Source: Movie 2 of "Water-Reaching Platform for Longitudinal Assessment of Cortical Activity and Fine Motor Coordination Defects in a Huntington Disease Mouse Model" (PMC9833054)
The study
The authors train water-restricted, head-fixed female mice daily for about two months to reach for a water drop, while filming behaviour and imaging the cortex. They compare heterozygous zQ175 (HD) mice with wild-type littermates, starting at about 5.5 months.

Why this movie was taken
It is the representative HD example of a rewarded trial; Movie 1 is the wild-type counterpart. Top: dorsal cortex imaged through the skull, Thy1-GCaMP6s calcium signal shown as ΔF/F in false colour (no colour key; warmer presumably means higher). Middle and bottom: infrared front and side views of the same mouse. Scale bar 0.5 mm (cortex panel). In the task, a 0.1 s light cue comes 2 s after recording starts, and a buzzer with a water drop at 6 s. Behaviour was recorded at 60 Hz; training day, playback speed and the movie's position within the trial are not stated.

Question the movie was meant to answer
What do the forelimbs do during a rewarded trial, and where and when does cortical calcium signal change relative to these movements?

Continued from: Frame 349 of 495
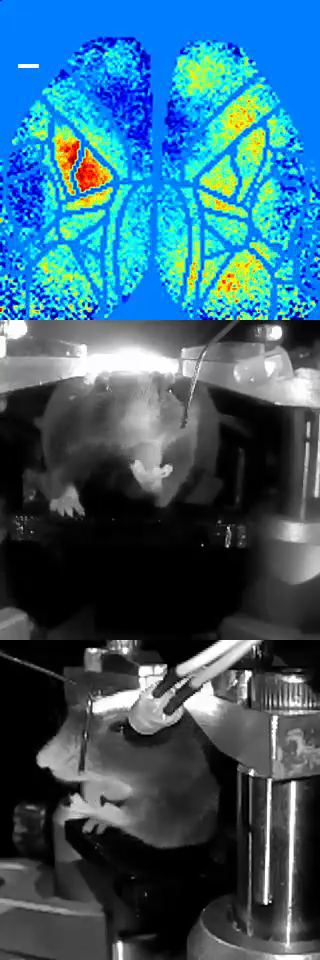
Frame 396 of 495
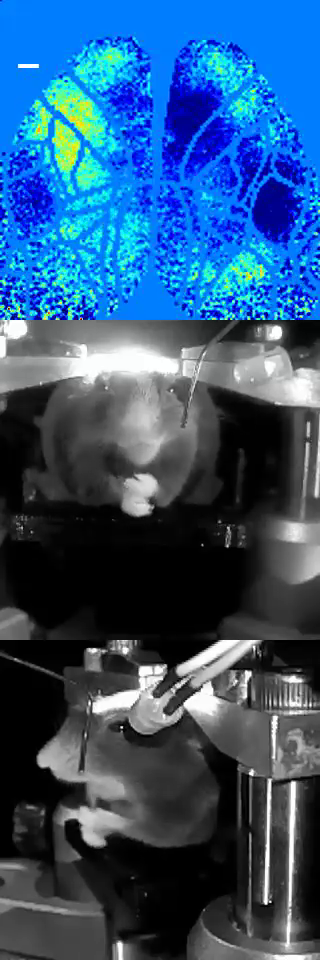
The mouse keeps licking while it ends its one-handed posture and brings both forepaws together. The pale oral structure descends onto the spout-side paw about five times per second throughout, so consumption has not stopped. That paw gathers its digits and gradually sinks. The opposite paw stays planted at first, then steps inward with spread digits and closes beneath its partner, ending stacked with it at the midline. The gap below the jaw at the end is one phase of a lick cycle with the paws lowered. Support for hand-to-mouth drinking is more likely than another reach, because the spout stays bare.

Medial frontal and retrosplenial signals pulse at the same rate as the licks, most strongly over vessel-shaped patches beside the midline. Brain motion or blood moving in midline vessels with each lick explains this better than bursts of firing; the sagittal sinus is suspected of distorting fluorescence nearby (PMC12119086).

Elsewhere cortex quiets unevenly. Frontal, limb and lateral sensory areas in the hemisphere presumed contralateral to the reaching paw sink to very low levels, fitting withdrawal of reach drive, though blood volume may deepen this. The other side's limb areas hold a plateau through the step and weaken afterward, while its lateral motor and mouth areas strengthen, fitting crossed control of the newly moving paw plus orofacial movement.

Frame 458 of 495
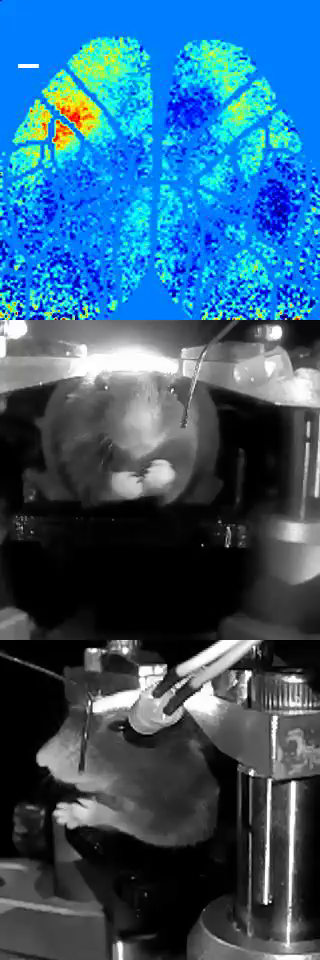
The mouse now drinks from both forepaws together: early on, the stacked paws rise beneath the jaw and stay clasped there while the pale oral structure keeps descending toward them about five times per second. Licking of residual water is therefore the likeliest activity, with some grooming possible, and a purely supportive grip less so. Late on the paws part and are held side by side; neither returns to the bare spout.

Cortical activity first weakens, then concentrates in anterolateral sensorimotor cortex of the hemisphere presumed contralateral to the former bracing paw. This focus, at the border of lateral primary motor, mouth and upper-limb areas in the overlaid atlas, survives a broad low and peaks as the paws separate, so local motor drive and touch feedback are likelier than a purely global signal or leftover GCaMP6s decay.

The opposite anterolateral cortex rises clearly only at the end, fitting two-paw engagement. Its medial frontal area stays low until a partial late recovery, so paw handling and licking continue without the strong midline activation seen during reaching. A brief midline brightening follows the vessel pattern and coincides with the paws jumping up, so it is probably motion or blood change; the broad low and rebound may include arousal.

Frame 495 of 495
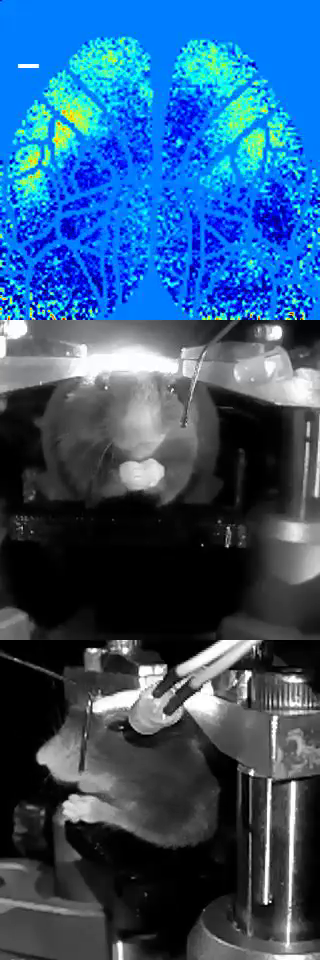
The mouse returns to a stable two-paw hold, so the earlier parting was a brief regrip rather than the end of paw handling. The forepaws rejoin quickly, rise together toward the jaw, then sink slightly and stay clasped. Weaker rhythmic changes at the mouth suggest that licking or grooming continues, but contact is not resolved, and no paw returns to the bare spout.

Activity in anterolateral sensorimotor cortex, at first concentrated in one hemisphere, becomes more balanced. The dominant focus weakens and extends laterally toward nose and face cortex, while its counterpart strengthens modestly during the hold, mainly in upper-limb and nose areas. This fits bilateral grip, touch feedback and perhaps orofacial movement replacing a more one-sided demand.

Retrosplenial and visual cortex sink slightly further, and posterior medial frontal cortex stays low. Anterior medial frontal cortex behaves differently: it holds in one hemisphere and continues its slow recovery in the other until the two match, near baseline. The strong midline drive seen around reaching is thus not needed to sustain this posture, but frontal cortex is not silent. Increased blood volume may deepen the posterior low, while persistent anterolateral activity argues against purely global dimming. Any HD-specific effect remains untestable here.

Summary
Excitatory neurons in frontal, limb and sensory cortex interact through reciprocal and callosal connections while driving spinal, striatal and brainstem circuits; Thy1-GCaMP6s reports their slow, pooled calcium signal. The drop appears at frames 241–242 here and at nearly the same frame in the wild-type Movie 1. If this is the 6 s delivery, the movie runs at about 40 frames per second of trial time and the cue falls near frame 81.

In frames 1–95, the mouse waited while a posterior signal, also present at the start of the wild-type movie, ran down and barrel-field cortex rose. A frontal-lateral network built up by 127, peaked near 136 and faded through 213–226 without a reach. After the drop, the face moved within a frame or two and a paw by 244. Medial frontal and retrosplenial cortex surged by 249–254, followed by limb sensory and motor cortex at 253–260 and visual cortex later. One lift ended as a step (259–265). The next became five reaching strokes (about 282–312), the last of which cleared the spout. The mouse then licked the paw about five times per second (from about 316) while frontal and midline signals ran down (349), brought the paws together by 396, and held them clasped to 495, with activity mainly in anterolateral cortex.

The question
The movie answers it largely for one trial. The forelimbs rest, reposition within about 0.1 s of delivery, then divide roles: one braces while the spout-side limb reaches (277–319). Water leaves the spout about 1.75 s after delivery. The paw returns to the mouth, and both paws later clasp (396–495).

Barrel-field cortex rises before visible movement. The medial frontal and retrosplenial surge reaches half height about 0.15 s after the first paw movement but precedes reaching, and limb cortex follows by about 0.1 s. During strokes, anterior frontal activity favours the presumed contralateral hemisphere (292–319), while limb areas, partly saturated in the display, stay high on both sides. Activity then declines and changes sides (349–396).

In Movie 1 the wild-type mouse stays almost still for 0.3–0.4 s after the drop, then clears it in one stroke by about frame 278. One trial per genotype cannot show a genotype effect. Cause, cue response and the signal near midline vessels remain unresolved; part of that signal pulses with licking and is probably motion or blood change.

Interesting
1. Frontal-lateral cortex activates without reaching (105–163), peaking about 1.4 s after the expected cue. The barrel-field part begins before the cue, so a simple cue response is unlikely to be the whole cause; expectation, whisking or arousal could contribute. Confidence is low. Align many trials to the cue, include cue-omitted trials, and track whiskers and pupil.

2. Midline cortex surges after repositioning starts but before the successful reach. It may support action initiation, or report arousal and feedback. The order is moderately certain; the role is not, because limb areas start below the display floor and vessels distort the midline. Compare buzzer-only and water-only trials, correct for blood volume and motion, and silence medial frontal cortex at delivery.

3. Reaching and licking seem to share a beat. The later strokes come about 8 frames apart with the oral structure emerging between them, and licking then continues at about the same period (289–440). A common brainstem rhythm could pace both limb and tongue, or each failed stroke may simply wait for a lick. Confidence is high for the licking period and low for coupling from so few strokes. Track paw and tongue at high speed over many trials, test phase locking, and compare HD with wild-type mice; the single wild-type example has a mouth rhythm of about 6.5 frames.

